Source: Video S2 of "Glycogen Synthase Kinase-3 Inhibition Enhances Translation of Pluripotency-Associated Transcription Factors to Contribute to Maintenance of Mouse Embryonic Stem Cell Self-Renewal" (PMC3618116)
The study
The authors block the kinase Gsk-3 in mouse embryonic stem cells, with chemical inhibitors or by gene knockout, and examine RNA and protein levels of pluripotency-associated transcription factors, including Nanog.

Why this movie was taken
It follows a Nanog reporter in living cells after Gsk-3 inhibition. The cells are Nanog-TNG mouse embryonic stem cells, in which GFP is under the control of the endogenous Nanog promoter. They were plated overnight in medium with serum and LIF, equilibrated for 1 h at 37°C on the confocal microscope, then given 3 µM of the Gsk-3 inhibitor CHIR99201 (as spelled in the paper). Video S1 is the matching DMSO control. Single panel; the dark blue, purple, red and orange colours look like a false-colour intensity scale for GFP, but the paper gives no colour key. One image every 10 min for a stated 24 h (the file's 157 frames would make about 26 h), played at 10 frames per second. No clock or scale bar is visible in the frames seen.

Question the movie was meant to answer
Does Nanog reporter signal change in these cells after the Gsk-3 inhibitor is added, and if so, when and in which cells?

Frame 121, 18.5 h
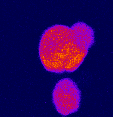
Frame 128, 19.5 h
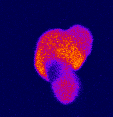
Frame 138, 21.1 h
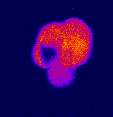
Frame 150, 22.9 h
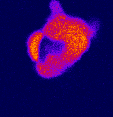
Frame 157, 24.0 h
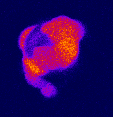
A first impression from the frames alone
Nanog-high cells surround and keep a nearly dark, cell-sized body for about 5 h. Seen: a faint body sits in the closing cleft at about 18.6 h. At 19.1 h a rounded dark body, slightly above background, lies between the colony and the lower group with a thin GFP-positive rim on its free side. It deforms (crescent, round, elongated) but is still there at 24 h, even after the ring opens at about 22 h. Inference: a Nanog-low cell is being enclosed by Nanog-high neighbours. It could be adhesive sorting, an entosis-like or engulfment event, or an early step in eliminating a less fit cell. Established knowledge: mouse ES cells in serum and LIF are heterogeneous for Nanog, and pluripotent cells can show cell competition, so the outcome for this cell matters. A fluid cavity, or an unlabelled dead cell, remains possible.

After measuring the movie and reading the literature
Bright stem cells enclose a dim, cell-sized body
In one film of one colony, a dim, cell-sized region in the gap between two merging clumps of Nanog-bright stem cells becomes surrounded in the imaged plane and stays for the last five hours or so, but one optical plane and one colour cannot show whether it is a living Nanog-low cell.

What cannot be tested comes first: the movie has one optical plane and one colour, so neither a nucleus, a membrane, life nor three-dimensional enclosure can be shown. Everything below is one event in one colony.

Mouse ES cells in serum and LIF mix Nanog-high and Nanog-low cells. Here bright cells, under a Gsk-3 inhibitor, form compact groups that merge. A dim region lies between two of them.

The observation holds. The dim region is found in 35 of 35 frames from 123 and in none of 36-122. The detector is not specific: it also fires on loose early groups and on dim skirts in the control. The region is mostly 200-400 pixels in a colony of about 3,000 and lasts 5.2-5.7 h. Bright cells meet 64-76% of directions at first and 97-100% at frames 149-155. A very faint early rim becomes a bright arm by frame 130. Often the region has a darker and a brighter part.

Cell or hole? With scatter calibrated in each frame, the deepest part is brighter than predicted in 31 of 35 frames, while open medium gaps at frames 43-45 are darker than predicted. Its open edge at 143-144 is sharp. These favour a faint solid body. Against it, frames 152-155 show no excess, an earlier pooled fit left only a small excess at 137-140, and light from bright cells above or below was not tested. A roofed cavity stays possible at about 35%.

Where did it come from? A very faint patch crosses the field from about frame 96 and is near the cleft by 121-122. That suggests capture of a motile reporter-low cell. But the track has gaps, two patches are visible at first, the patch is dimmer than the body, and a similar one lies outside the colony in many later frames. Identity is not shown.

My best account is passive trapping of a reporter-low cell or cells, about 50%. The cause is untested. Entosis and cell competition gain no support: the surround is many cells wide, and no death or expulsion is seen. Staying dim would be ordinary: only 40% of sorted Nanog-low cells were positive after 24 h of inhibitor.

The paper prints the body in Fig 1C, CHIR-2 at 20 and 24 h, without comment. The control cannot test it. The nearest paper opened shows adhesive ES cells forming a shell round less adhesive mutants. What is left as new is one filmed, unproved instance. A nuclear marker and z-stacks would settle it.

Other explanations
1. Medium-filled cleft or cavity with bright cells above or below adding out-of-focus light (about 35%). For: it appears as two groups meet; brightness varies widely (8-30) as neighbours move; two-part brightness fits a partial roof; no excess over scatter at 152-155. Against: open gaps at 43-45 are near background and the free edge at 143-144 is sharp. Those control gaps are open, so they do not test a roofed cavity; this rival is not excluded.
2. Dead or unlabelled cell or debris trapped in the cleft (about 12%). For: no viability marker. Against: keeps a cell-like area and changes shape; no fragmentation seen. Not excluded.
3. Entosis, true cell-in-cell engulfment (about 2%). Against: the surround is many cells wide and incomplete in plane in most frames.
4. Active cell competition (under 1% as shown). No death or expulsion seen in 35 frames.
5. Imaging artefact (under 1%). It moves with the colony for 35 frames; no saturation or palette wrap-around.

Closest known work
Nearest, PMC7788919 (opened, passages read): in wild-type plus E-cadherin-null mouse ES aggregates, adhesive cells are first surrounded, later form a shell round the less adhesive cells; spheroids collide and fuse. Same: ES cells of one kind enclosing another, fusing aggregates. Differs: engineered adhesion, suspension culture over 2 days, no Nanog reporter.
PMC4725202 (opened, passages): differentiating serum/LIF ES cells die by apoptosis in chimaeric embryos. Differs: embryos; no death seen here.
PMC5101832 (opened, passages): ES cells enter mesenchymal stem cells by entosis. Differs: other host, single-cell vacuole.
PMC3602340 (opened, passages): about half of serum/LIF ES cells lack Nanog; flattened cells at colony edges. Explains dim cells near colonies.
PMC4544010 opened, no match to searched words. PMC8443275 abstract opening only: human variant cells corral wild-type cells.
Left as new: only the single filmed instance, by reporter level rather than engineered adhesion, and only if the body is a cell.

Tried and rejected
First hole finder (fill-holes) failed on gapped rings; replaced. Pooled scatter fit overpredicted in medium gaps and underpredicted around the colony's outside, so it was replaced by a frame-matched fit; this too overpredicts in narrow gaps and tests side scatter only, not light from above or below. The claim that the roaming patch is the enclosed body was dropped to a possibility. Control hits are dim skirts, not enclosure. Nine literature searches found no report of this event, which is weak evidence because they match titles and abstracts only.

